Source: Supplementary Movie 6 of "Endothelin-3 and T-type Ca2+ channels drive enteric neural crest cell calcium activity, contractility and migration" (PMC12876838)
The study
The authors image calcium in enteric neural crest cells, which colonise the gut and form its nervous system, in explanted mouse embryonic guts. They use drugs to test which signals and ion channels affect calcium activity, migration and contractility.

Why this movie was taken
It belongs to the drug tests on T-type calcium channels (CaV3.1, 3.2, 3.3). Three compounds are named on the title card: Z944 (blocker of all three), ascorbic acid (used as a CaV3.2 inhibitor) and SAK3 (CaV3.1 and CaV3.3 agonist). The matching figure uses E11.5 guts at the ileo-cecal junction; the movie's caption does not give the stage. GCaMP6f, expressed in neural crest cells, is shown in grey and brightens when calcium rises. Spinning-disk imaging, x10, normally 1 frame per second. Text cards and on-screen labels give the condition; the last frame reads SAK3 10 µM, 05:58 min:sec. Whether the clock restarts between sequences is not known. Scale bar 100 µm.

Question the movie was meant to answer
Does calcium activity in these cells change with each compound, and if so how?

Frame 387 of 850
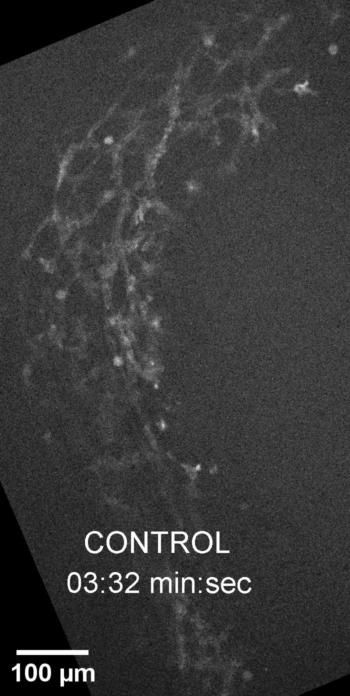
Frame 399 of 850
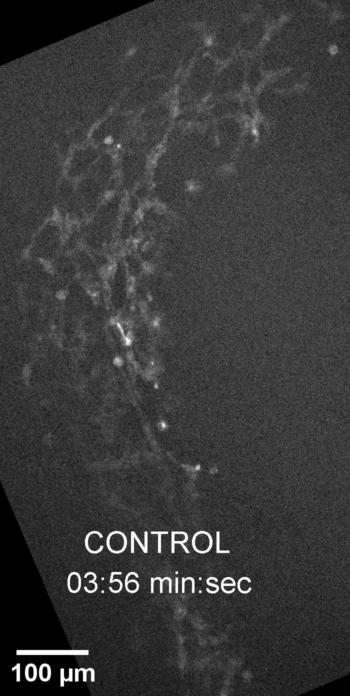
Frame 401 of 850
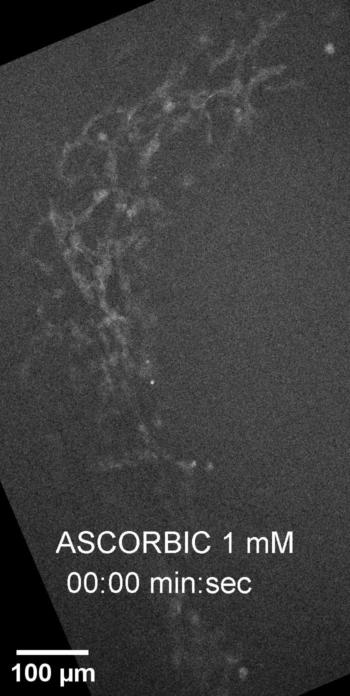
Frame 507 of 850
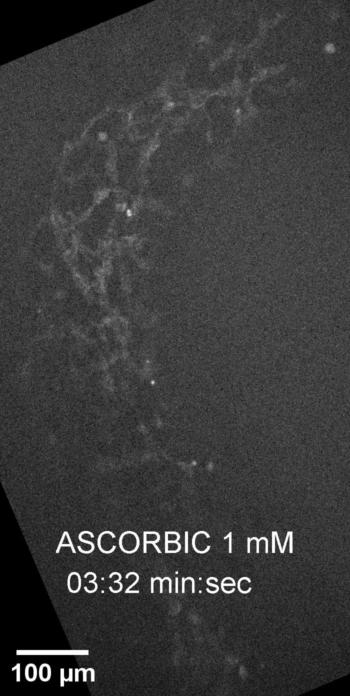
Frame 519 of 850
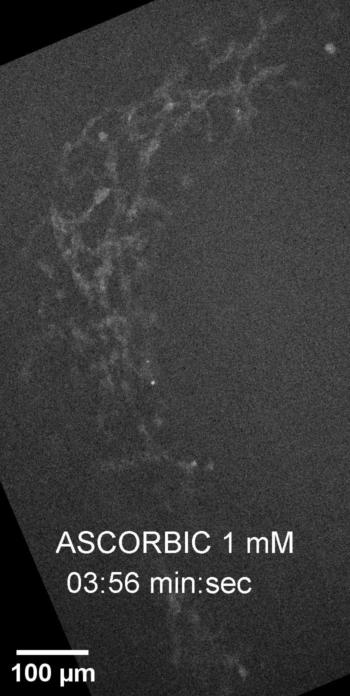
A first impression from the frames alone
One repeatedly bursting cell with a process of about 150 µm keeps firing in ascorbic acid while the rest of the network quiets. Seen: the cell fires in bouts in control (02:08, 02:52, 03:04, 03:20, 03:52). It fires again in 1 mM ascorbic acid (01:24, 01:32, 02:00, about 02:20, 02:44 to 02:56, 03:40), with calcium rising along the same process within one 4-second view. Network-wide, starts fall from about 18 to 7 per minute. Inference: the population may be mixed, with many cells depending on CaV3.2 and a few pacemaker-like cells using CaV3.1, CaV3.3, high-voltage channels or stores. The pooled rate would hide this difference. The cell could be an early neuron or an excitable progenitor.

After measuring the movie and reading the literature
One long-processed gut cell keeps firing in ascorbate
In one embryonic mouse gut, a single cell with a process about 160 µm long, 1 of about 60 active cells counted, fires repeated calcium bursts before and during ascorbic acid while events across the network fall by roughly half to two thirds; why it continues was not tested.

What would decide the interpretation could not be run: there is no washout, second blocker or staining for this cell, and no undrugged recording with a comparable gap. Cause and mechanism are therefore untested.

The cell itself is real. It is silent for two minutes of control, then fires six brief calcium transients; in 1 mM ascorbic acid it is silent for about 80 s and bursts again, some transients merging into plateaus. Averaging its firing moments separately in each sequence draws the same soma, kinked process and bright far end, 164 and 163 µm along the path, with no comparable signal alongside. Another cell coming into focus is excluded. The network meanwhile falls from 18.5 starts per minute to 6.5, or to 10.2 when the threshold allows for the dimmer image.

The cell is unusual in control: 5.6 s transients against a median of 9.9 s, and the longest co-active process surveyed. A young neuron fits, but in Movie 2 only 1 of 9 Tuj1-bright sites is a clear fast burster, and as a group they are neither more active nor faster than the other 45.

Its persistence does not by itself show drug resistance. Given the network-wide share of events in drug, so many from this cell has p = 0.05-0.12, before allowing for its selection from about 60 cells and for bout firing. Of 15 repeatedly active control cells 3 fire in drug; another cell with six control starts has none.

Per-cell counts across the switch are less uniform than a common reduction predicts, even at well-registered sites (p 0.03 fixed, 0.004 scaled). Undrugged halves and the Z944 pair are uniform. Three results count against reading this as a resistant class: the effect grows without the focal cell; 12-16 cells fire only in drug while 3-6 fire in both; and the SAK3 pair, an agonist, is also non-uniform (p 0.01). Turnover of active cells over an unknown gap would do the same.

The paper pools grid squares and follows no single cell through drug. Its Fig. S10d plots lower total activity with no significant change of frequency in squares still active, whereas Z944 lowers both. That is compatible with some cells falling silent while others keep their rate, but the measure is coarse for rare events. My searches found no report of ascorbate-resistant enteric crest cells.

Overall: observation confirmed for one cell in one gut; interpretation open and weaker than first written.

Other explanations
1) A different cell in focus: rejected, under 3%.
2) Partial block plus chance for this cell: not excluded, about 70% (above).
3) Mixed population. For: per-cell counts across the AA switch depart from a common reduction (p 0.03 fixed, 0.005-0.008 scaled); this holds at well-registered sites only (local match over 0.7: 54-58 cells, p 0.03 and 0.004); undrugged recordings split in half do not depart (p 0.69-0.93), nor does the Z944 pair (p 0.9995). Of cells with 2 or more control starts, 3 of 15 fire in AA, against 24 of 37 that fire again in the next half of undrugged recordings.
Against: removing the focal cell strengthens the departure (p 0.004 and 0.001-0.002), so this cell does not cause it. 12-16 cells fire only in AA and just 3-6 fire in both: this is turnover, not a silenced class and a resistant class. The SAK3 pair, an agonist in a well-registered field, also departs (p 0.01), so the departure is not specific to block. Undrugged halves are contiguous, while the control-to-AA gap is unknown. In windows matched for length, repeat cells are too few: 2 of 4 undrugged, 1 of 4 in AA.
4) Focus change: weakened by the well-registered-site test, but contrast at the median site is 0.64 of control, so not removed.
5) Slow drug entry, or AA acting elsewhere than CaV3.2: possible, untested.

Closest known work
Nearest opened: PMC12876838 (source, passages and figures): same recording and pooled inhibition by AA. Left as new: following one identified cell and its process through AA, and per-cell counts.
PMC11363105 (opened, passages): same lab, GCaMP6f; TTX-resistant activity at E11.5, L-type-dependent activity in later neurons; cites Hao et al. 2017 for early activity in differentiating neurons and crest cells (that paper was not found, not read). Same: early cells are active. Differs: no CaV3.2 inhibition of single cells.
PMC4370736 (opened, passages): E11.5 ENCCs express several calcium-channel genes including Cacna1h and Cacna1g; which channels undifferentiated ENCCs express is left open. Same: mixed channels plausible. Differs: no calcium imaging.
PMC5350092 (abstract opening only): CaV3.2 promoter active from E9.5 in neural crest.

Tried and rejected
Refocused neighbour: rejected. Poor registration as cause of the non-uniform counts: not supported, they persist at sites matched above 0.7. Focal cell as cause of the non-uniform counts: rejected. Resistant class defined by the AA pair: not supported, because of the 12-16 drug-only cells and the SAK3 pair. Tuj1 link in Movie 2: no group difference (a check included clock-text sites and was discarded). First process-length survey missed the focal process (80 µm) and was redone at a threshold that recovers it in control but not in AA. Counter-example: another repeatedly active control cell at (264,113), 6 starts, has none in AA.

